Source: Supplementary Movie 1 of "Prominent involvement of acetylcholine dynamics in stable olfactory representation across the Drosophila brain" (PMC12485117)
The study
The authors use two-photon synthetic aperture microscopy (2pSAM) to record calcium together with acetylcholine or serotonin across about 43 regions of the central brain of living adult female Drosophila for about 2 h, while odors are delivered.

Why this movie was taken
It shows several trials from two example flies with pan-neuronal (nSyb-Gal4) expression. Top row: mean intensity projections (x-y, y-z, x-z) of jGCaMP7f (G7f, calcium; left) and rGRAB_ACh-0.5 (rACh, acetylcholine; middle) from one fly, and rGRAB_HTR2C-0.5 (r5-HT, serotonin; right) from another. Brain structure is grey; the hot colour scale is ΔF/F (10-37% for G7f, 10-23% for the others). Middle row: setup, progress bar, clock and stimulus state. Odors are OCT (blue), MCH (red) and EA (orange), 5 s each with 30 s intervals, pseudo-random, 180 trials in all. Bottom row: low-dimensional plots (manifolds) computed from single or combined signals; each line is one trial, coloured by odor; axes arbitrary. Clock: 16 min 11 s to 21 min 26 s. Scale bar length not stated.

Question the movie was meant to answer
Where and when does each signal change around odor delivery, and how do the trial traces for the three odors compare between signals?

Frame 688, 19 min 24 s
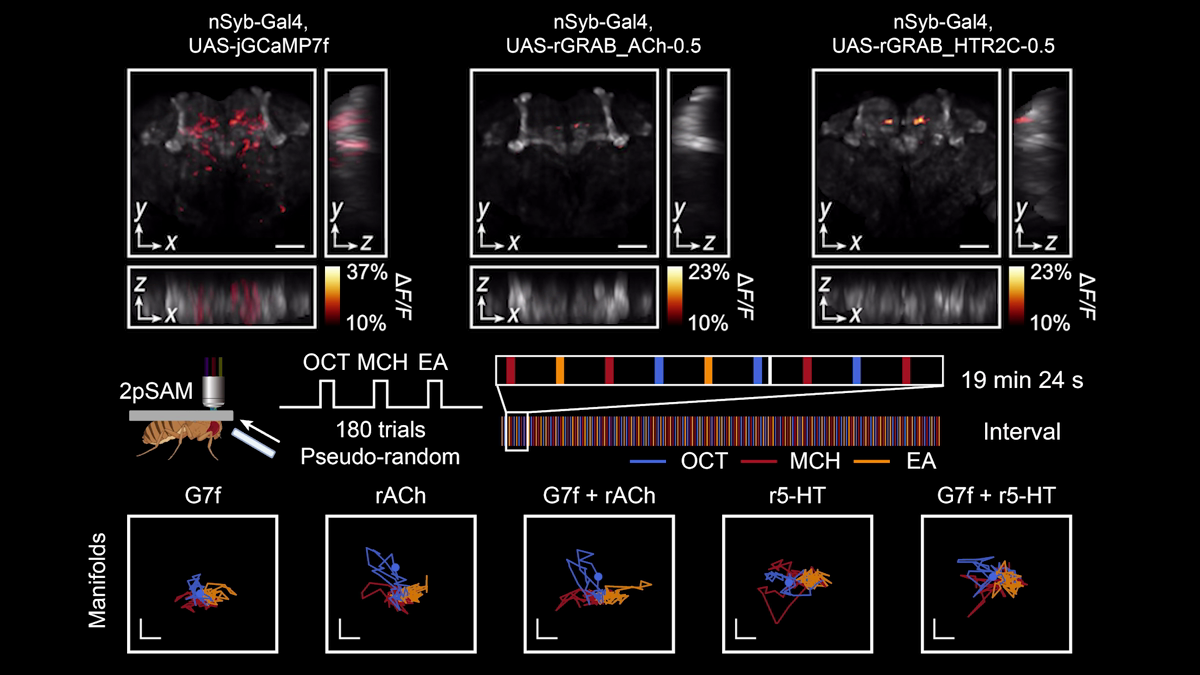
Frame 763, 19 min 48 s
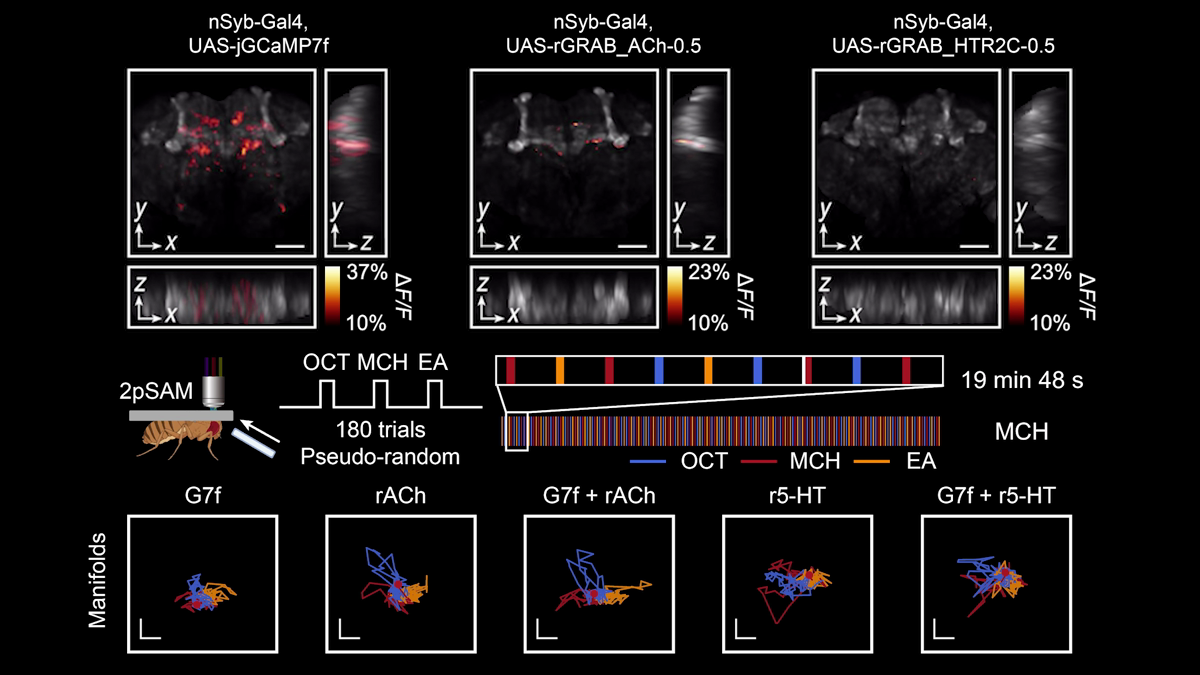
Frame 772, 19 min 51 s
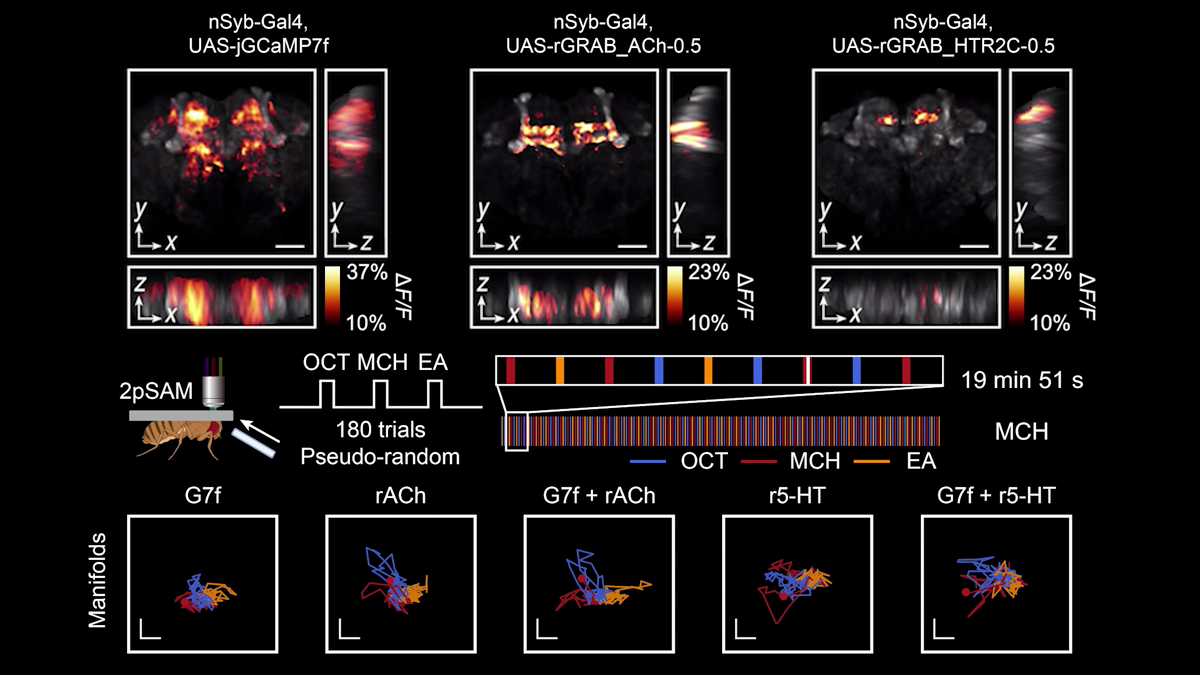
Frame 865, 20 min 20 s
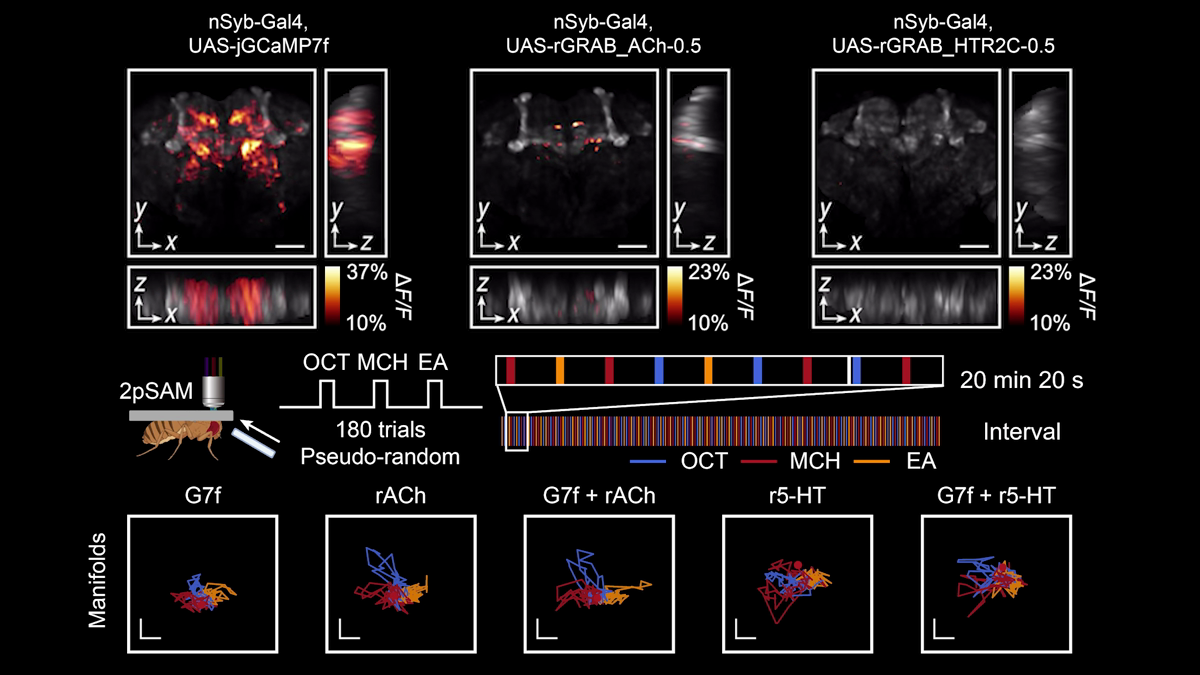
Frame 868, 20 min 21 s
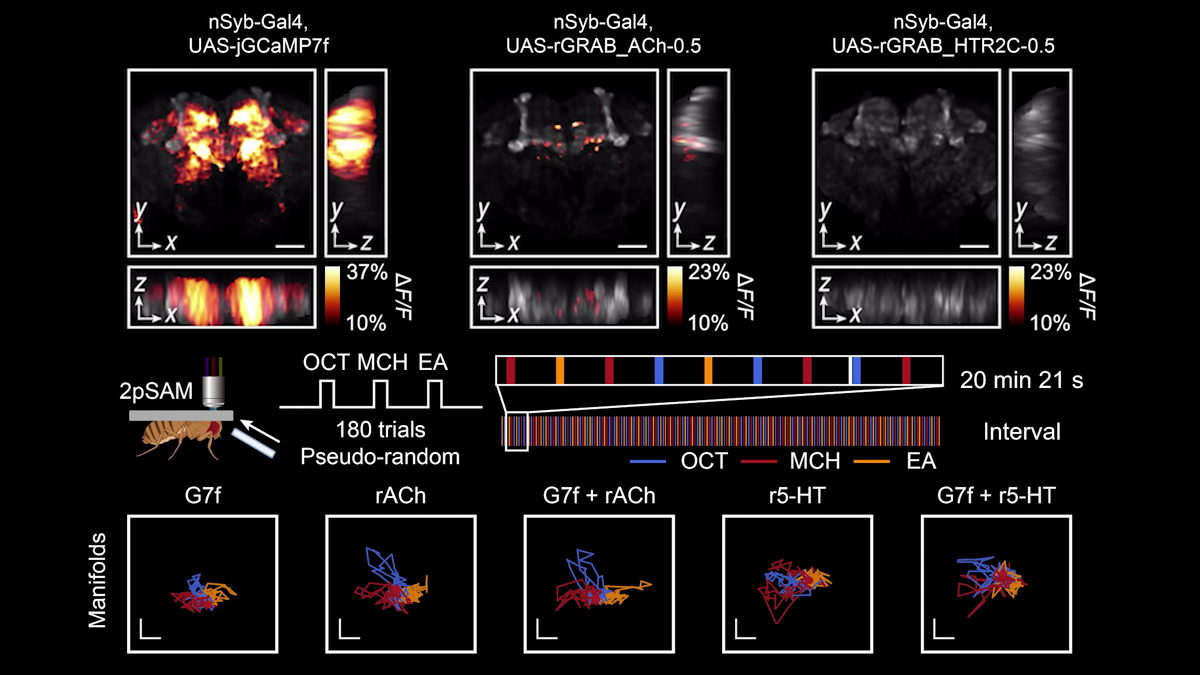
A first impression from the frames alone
A minutes-long calcium state starts around a failed OCT response and has a different footprint from the odor response. Seen: early odor responses (frames 104, 218) are compact dorsal blobs flanking the vertical lobes and form mainly one dorsal band in y-z. During the second OCT pulse that peak is missing. By frames 675-703 a patchy network appears instead, with a second y-z band at mid height near the midline. It waxes and wanes for about two minutes through later odors, and a dim remnant is still present at frame 1075. Inference: the brain switched into a second internal state, such as movement, arousal or a persistent modulatory state, and the switch either suppressed or replaced the usual dorsal odor response. Established: walking raises calcium broadly in fly brains, but behavior is not shown here. Acetylcholine in the same fly shows no equally widespread rise. A slow displacement of the brain, or a baseline offset, remains a real alternative.

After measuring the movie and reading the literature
A long calcium state during odor trials
Partway through the movie, calcium in one fly's brain rises for about two minutes in a broad pattern unlike its usual odor response and stays up between odor puffs; the paper's own plots appear to contain this episode and similar ones without comment, and its cause is not shown.

The cause could not be tested: no body video, registration record, raw fluorescence or calcium-insensitive channel is available here. What follows is one episode in one fly.

In this fly an odor pulse normally lights two compact dorsal patches beside the mushroom body vertical lobes for a few seconds. From about 19 min 14 s a patchy, bilateral pattern reaching mid-height neuropil appears and remains to the end. The first reader's observation holds: calcium returns to near zero in five of five earlier intervals and in none of the four later ones. Three of three plateau maps differ from the five early odor maps, most clearly the first (r 0.08-0.27, against 0.88-0.97 among odor maps; later plateaus reach 0.49), and the mid-to-dorsal ratio rises from at most 0.17 to above 1.3.

Several details need changing. The second OCT pulse gave reduced calcium (90 against 518), not none, and normal acetylcholine. The mid-height signal had already appeared briefly in two of five early responses. Two of three later pulses, both MCH, gave full dorsal responses on top of the state; the third OCT pulse showed no separable calcium increase while acetylcholine rose, so a change specific to OCT remains possible. Of five rises away from pulse onset, one began about 3 s before an odor; the other four followed odor offset and may be off-responses.

Displacement is unlikely but not excluded. The map does not follow structure and the red channel changes only focally, yet its overlap with calcium is higher here than early on, and the displayed anatomy is a fixed picture. The 87 s trailing baseline would absorb slow drift, but also erase a true plateau, so the fading and duration cannot be trusted.

The paper appears to plot this epoch without discussing it. Nine of nine odors match stimuli 3-11 in Fig. 3c, where a dark band starts at stimulus 8; Fig. 2c has humps at the same stimuli and near 24-26. That it is the same fly, and that later bands are the same state, is inferred. Figs. 4, 5 and most supplementary figures were not opened as images.

The likeliest explanation is heightened movement or arousal, about 60%. The source reports calcium-motion correlations, and Schaffer 2023 describes brain-wide activity following running and flailing over seconds to a minute. Against it, acetylcholine, said to follow motion comparably, rises little here. What is left as new is small: the footprint of such a state beside odor responses and acetylcholine in one fly. Aligning the authors' abdomen videos with the Fig. 3c bands would decide it.

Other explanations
(1) Odor-driven sensitisation, prolonged response or off-responses, ~17%. FOR: first pixels at OCT2 (frame 657); 4 of 5 rises follow offset; OCT calcium altered in 2 of 2. AGAINST: one surge precedes odor; pattern persists through 4 of 4 intervals; footprint differs.
(2) Other internal state (neuromodulatory, sleep/wake, damage or seizure-like), ~14%. Not excluded; responses continuing over 2 h in the figures argue against damage.
(3) Brain displacement, ~6%. FOR: displayed anatomy is a fixed picture, so motion is untestable in pixels; plateau calcium maps overlap the ACh maps more (r 0.39-0.51) than early odor maps do (0.05-0.25), as a shared artefact might. AGAINST: no correlation with structure or its x/y gradients (|r| at most 0.04; gradient magnitude -0.04 to -0.14); no equally wide red-channel change; frames were motion corrected; left-right mirror r 0.64.
(4) Baseline computation as cause, ~2%. F0 is the lowest 30% of the previous 200 frames at 2.3 Hz (87 s). Slow drift is absorbed. It does distort the end: in simulation a permanent 30% step reads 12% at +75 s and 0 at +87 s, so fading and true duration are unreliable.
(5) Valve or air cue before odor, ~1%: pre-odor rise in only 1 of 9 pulses.

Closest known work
Nearest: PMC10495430 (opened, Schaffer 2023). Most imaged neurons follow running and flailing over seconds to a minute; 31% have time constants above 20 s, possibly arousal. Same: broad slow calcium activity. Differs: behavior measured, no odor trials, cells not neuropil, no ACh.
PMC10168698 (opened, Aimon 2023): global change with walking bouts; some regions lead walk onset. Differs: no odor series.
PMC6395010 (opened, Aimon 2019): global rise on walking, not grooming; odor drives dorsal neuropils, LH and MB. Differs: the two are mapped separately.
PMC12485117 (source, opened): plots the likely epoch uncommented.
PMC9840979 (abstract only): restrained flies alternate flailing and immobility.
Brezovec 2024 and Mann 2021, cited by the authors, were not found in the open set and not read; either could narrow this further.
LEFT AS NEW: only the description, in one fly, of such a state's footprint beside odor responses and a simultaneously imaged ACh channel that shows little of it.

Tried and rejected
Drift test on grey anatomy: uninformative, the picture is static. 'OCT response missing': narrowed to reduced calcium with normal ACh. 'State suppresses odor responses in general': not supported, MCH full in 2 of 2; suppression specific to OCT is not excluded. My earlier claim that interval surges show independence from odor is narrowed to 1 surge, since 4 of 5 follow odor offset. Duration from fade-out: rejected because of the 87 s baseline. A 3-component NMF splits the plateau into an early midline pattern and a later broader one: real change or clipping, unresolved, so 'one state' is itself a simplification. The 5-HT panel is another fly and cannot serve as control.

